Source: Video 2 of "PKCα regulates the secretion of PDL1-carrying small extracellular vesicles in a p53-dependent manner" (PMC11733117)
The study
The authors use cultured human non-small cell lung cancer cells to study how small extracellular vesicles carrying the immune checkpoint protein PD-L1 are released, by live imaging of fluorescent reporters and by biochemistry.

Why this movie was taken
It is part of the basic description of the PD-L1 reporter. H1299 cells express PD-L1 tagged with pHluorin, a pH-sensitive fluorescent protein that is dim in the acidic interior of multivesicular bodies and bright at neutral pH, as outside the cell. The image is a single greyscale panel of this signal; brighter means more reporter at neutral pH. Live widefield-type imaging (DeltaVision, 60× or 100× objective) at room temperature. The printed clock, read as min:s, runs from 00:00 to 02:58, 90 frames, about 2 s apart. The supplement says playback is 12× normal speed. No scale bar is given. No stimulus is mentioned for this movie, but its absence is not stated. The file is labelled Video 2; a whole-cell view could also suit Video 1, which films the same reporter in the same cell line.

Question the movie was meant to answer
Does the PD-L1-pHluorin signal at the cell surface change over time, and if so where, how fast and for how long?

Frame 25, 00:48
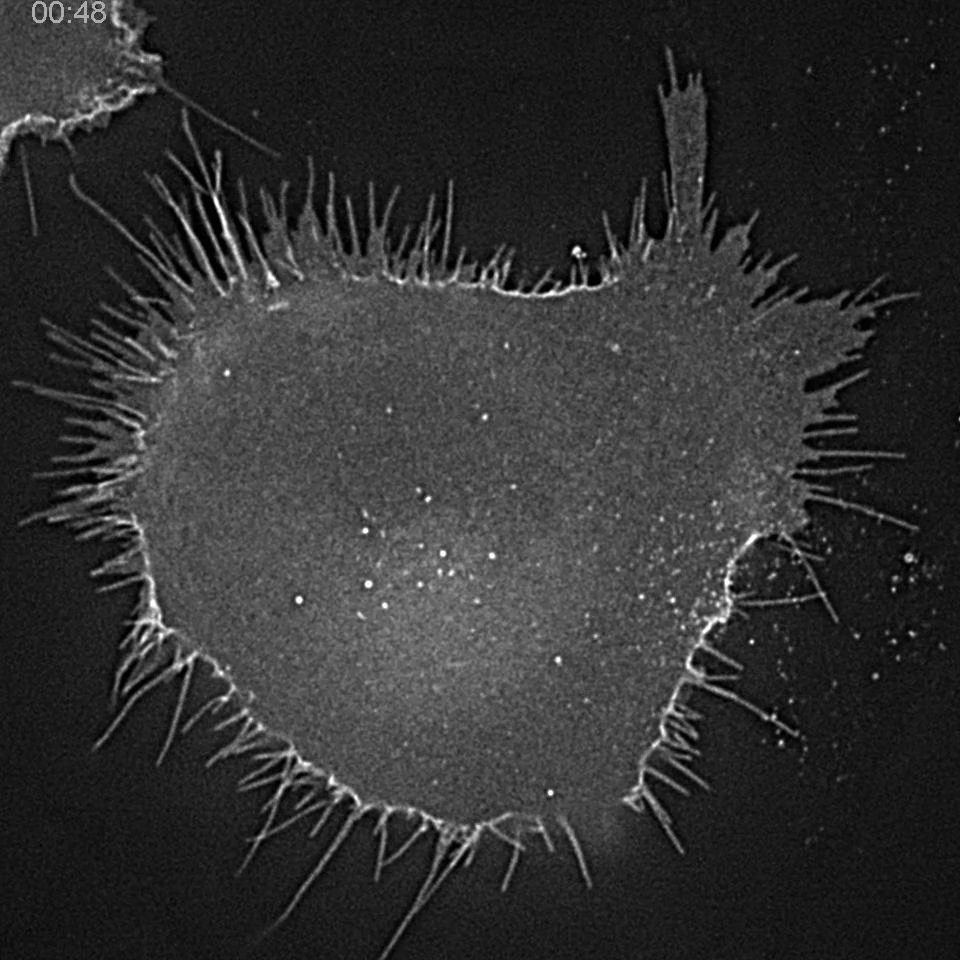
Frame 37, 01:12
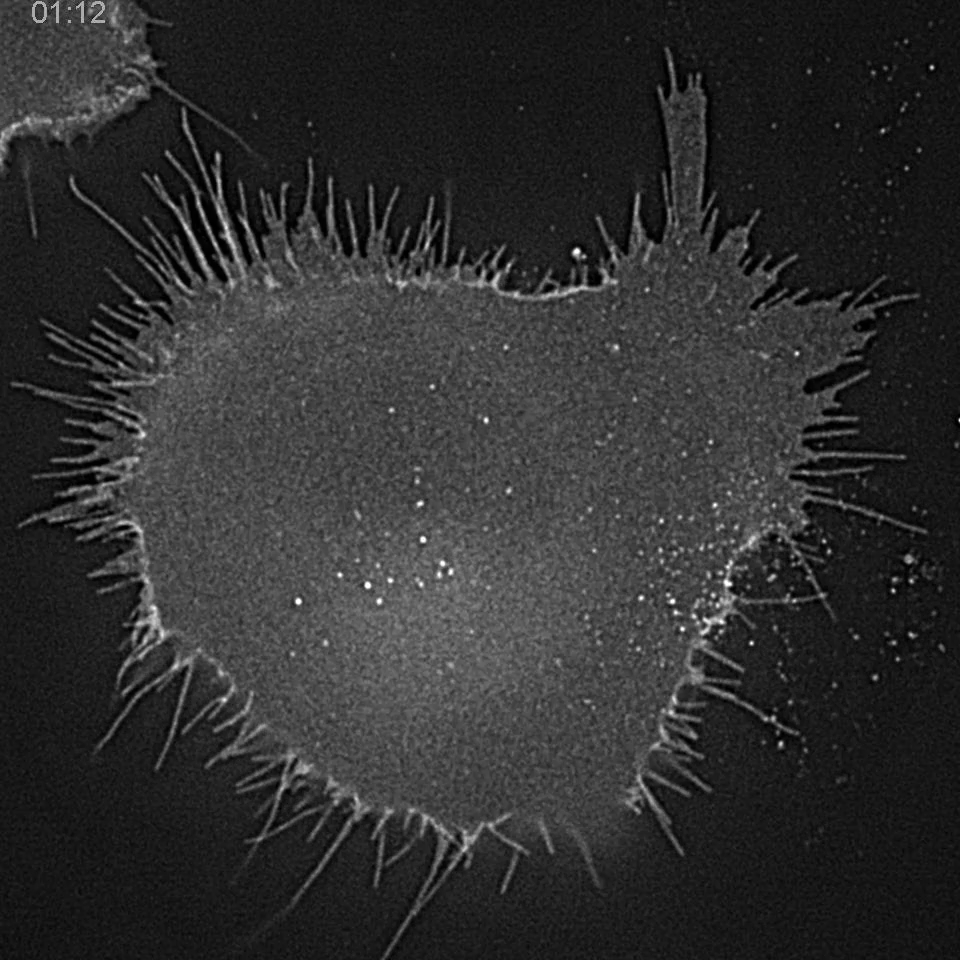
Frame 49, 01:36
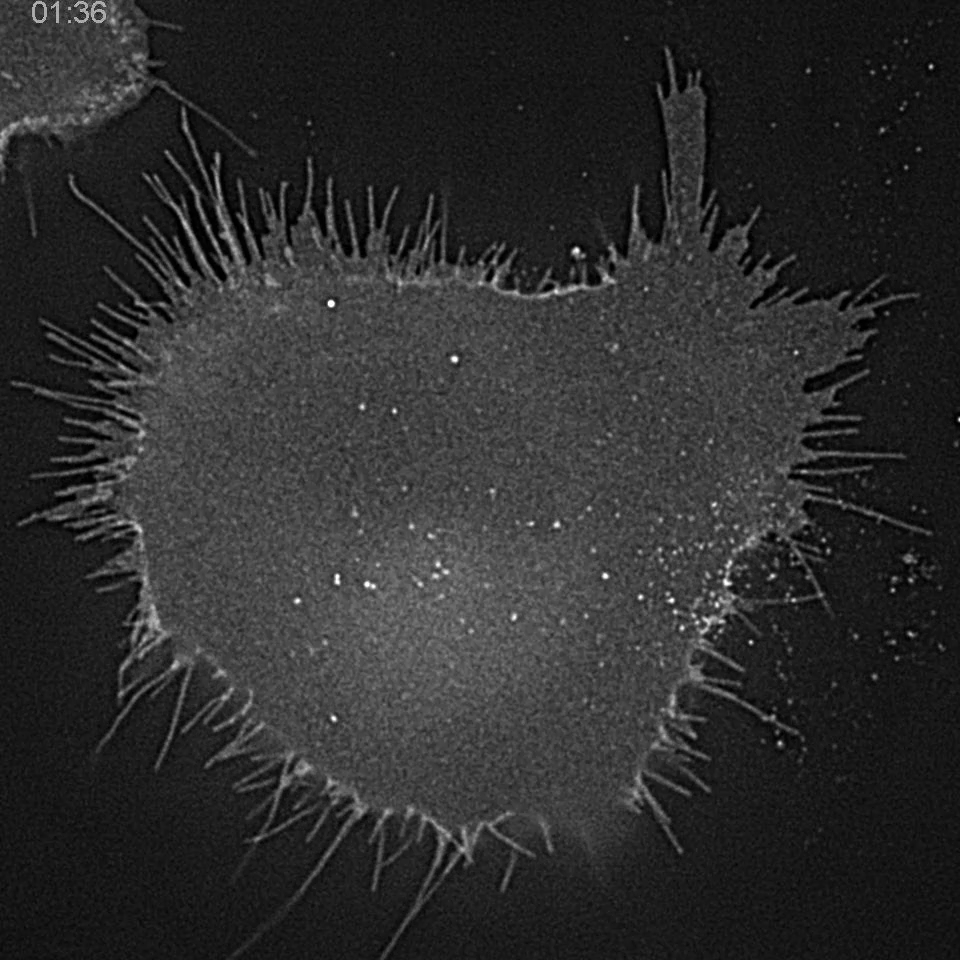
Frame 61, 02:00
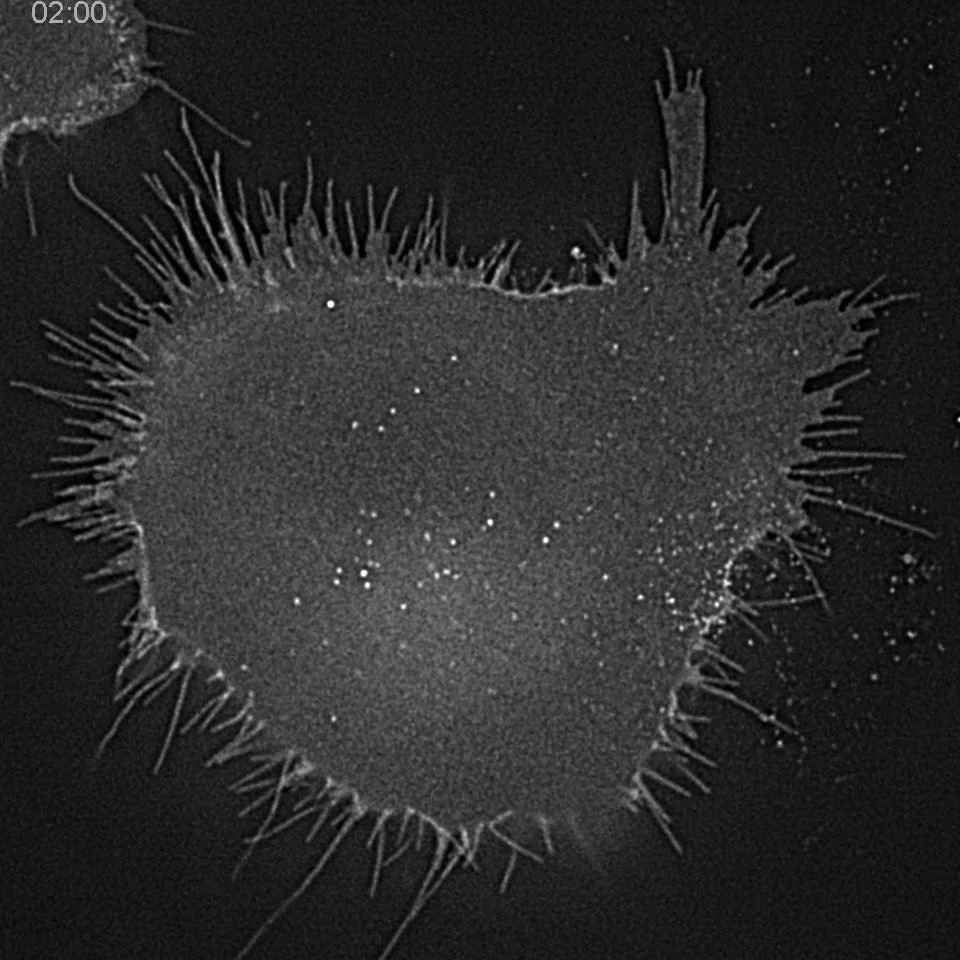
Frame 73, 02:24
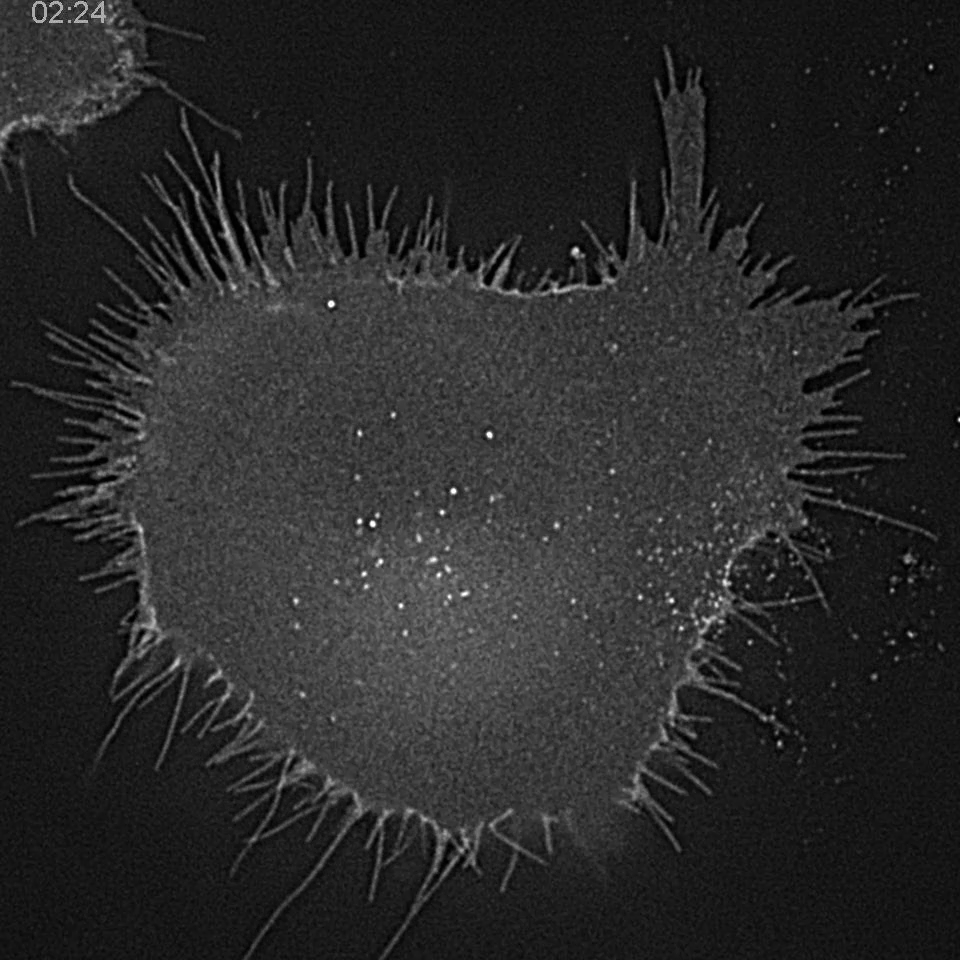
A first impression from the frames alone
A dim PD-L1 spot creeps past a fixed spot, stops, and a bright spot then lights up where it stopped. Seen: a dim spot present by 00:50 just below and to the side of the 00:48 spot creeps toward it from about 01:10, lies almost against it at about 01:36 and is just above it by about 01:50. At 02:00 a much brighter spot is present at nearly that position; it holds for about 16 s and then fades. Notes 5 and 6 treated it as a new onset with no history. Inference: this could be one weakly acidic multivesicular body seen approaching, stopping and then opening, a sequence the notes report nowhere else. The close pass also makes the 112 s lifetime given to the 00:48 spot less secure, because the two could have been exchanged in tracking. A different, fully quenched organelle could have fused at the same place.

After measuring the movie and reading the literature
Drifting PD-L1 spot only passes a later flash
In this one event a dim PD-L1 spot does drift past a fixed spot, but it keeps going and is still visible beside the bright flash that appears at 02:00, so the flash is a separate spot coming up from background and not the drifting spot lighting up.

The finding proposes that one weakly acidic PD-L1 organelle was seen approaching, stopping and opening. The decisive limit comes first: with one colour, no raw camera data and no acid or ammonium test of this cell, what either spot is cannot be tested. Whether they are the same spot can be, and in this single event they are not.

A moving spot is present from the first frame, drifts slowly, then turns toward the fixed spot that came on at 00:48. It passes no closer than 6.0 px, and both are fitted in 20 of 20 frames around the pass. The two become almost equally bright at 01:48-01:50, so brightness alone would not keep them apart, but the fixed spot holds its place to within about half a pixel and the mover's path is smooth. Its roughly 112 s persistence is therefore not undermined.

At 01:50 the mover lies just above the fixed spot, as the first reader saw. It does not stop: it advances 1.2-3.2 px in every frame. At 02:00 a bright spot appears at (363.4,572.8), 12.4 px away. Mover and flash are separately visible in 4 of 4 frames from 02:00 to 02:06. In the three preceding frames the flash site reads background, whereas a spot of the mover's brightness placed there by computation is plainly recovered, and one a third as bright is still above background. A fainter one could be missed. Both refuting conditions stated with the finding are met.

Against this reading: the mover came within 4.8 px of the site 10 s earlier and then dimmed by about a third. Such a pass occurs at about 5% of random dark sites in the cluster, so it is not trivial for one site, but among 48 onsets a few are expected. After about 02:06 the mover is too dim to follow securely.

The flash holds for about 16 s, clipped, and fades over tens of seconds. That time course matches what the paper calls MVB-membrane fusion, with no spot in the pre-fusion frame (Fig. 1d, 2a,b) and mean duration 46.2 s. That it is such a fusion is inference. Figures 3, 4 and S1 map fusion positions only.

A search for dim spots waiting at flash sites flagged 1 of 48 here and 1 of 7 in Video 1, neither convincing; Videos 3 and 4 are too crowded. Transport and docking before fusion are already shown with a second, pH-insensitive tag (PMC7190671).

Conclusion: an error of linking widely spaced stills. Nothing is left as new.

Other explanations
1) C opened as B (the reader's inference). For: passes 4.8-5.4 px from B's site at f56-57. Against: seen apart from B in 4 of 4 frames f61-64; site dark in f58-60. This meets the finding's own refutation test. About 0.01.
2) Swap: C jumped to B and a new dim spot took its place. For: dense field, 2 s sampling. Against: needs an 11.6 px jump against 1.2-3.2 px steps, plus a new dim spot within about 2 px of C's last position with similar amplitude (134.8 then 125.1). About 0.02.
3) C and F exchanged at the close pass, so F's roughly 112 s persistence is wrong. For: 6.0 px approach; C dims at f45-48 and the two have near-equal amplitude at f55-56 (241 v 219, 227 v 214), so brightness alone does not separate them there. Against: F stays within x 366.3-367.1, y 583.8-584.6 through f41-59, C's path is smooth, and both are fitted in every frame. About 0.03.
4) Processing artefact makes B. For: deconvolved-looking, 8-bit, clipped. Against: local, lasts tens of seconds, neighbours unchanged. Below 0.01.

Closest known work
Nearest opened: PMC7190671 (Sung 2020, passages read): pHluo_M153R-CD63-mScarlet uses a pH-insensitive second colour to show MVB transport and docking before fusion. Same question; differs in cargo (CD63), cell (HT1080) and two colours. 
PMC5839777 (Verweij 2018, passages read): CD63-pHluorin fusion as a sudden intensity rise with long signal (mean 106.55 s); same class as B, by TIRF; no weakly bright approaching MVB in the passages read.
PMC11733117 (source, passages and figures read): same reporter and same dark-to-bright events.
PMC6080937 (Munc13-4): abstract only, not opened.
Left as new: nothing. The proposed approach-stop-open sequence is not what the pixels show.

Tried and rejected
C=B: rejected (seen apart 4 of 4 frames). C/F exchange: rejected by joint refits in 20 frames, although brightness is near-equal at f55-56. Hidden dim precursor at B: none down to about a third of C's brightness (injection); fainter not excluded. Docked precursor at other onsets: 1 of 48 flagged in the main movie, not convincing by eye. Three onsets (334,718 f40; 605,576 f41; 490,435 f71) show faint signal only in the single frame before, possibly onset within that exposure. Not relied on: linking of C after about f64, and B's clipped peak height. Cannot be run here: pH-insensitive second colour, TIRF, unprocessed camera frames.

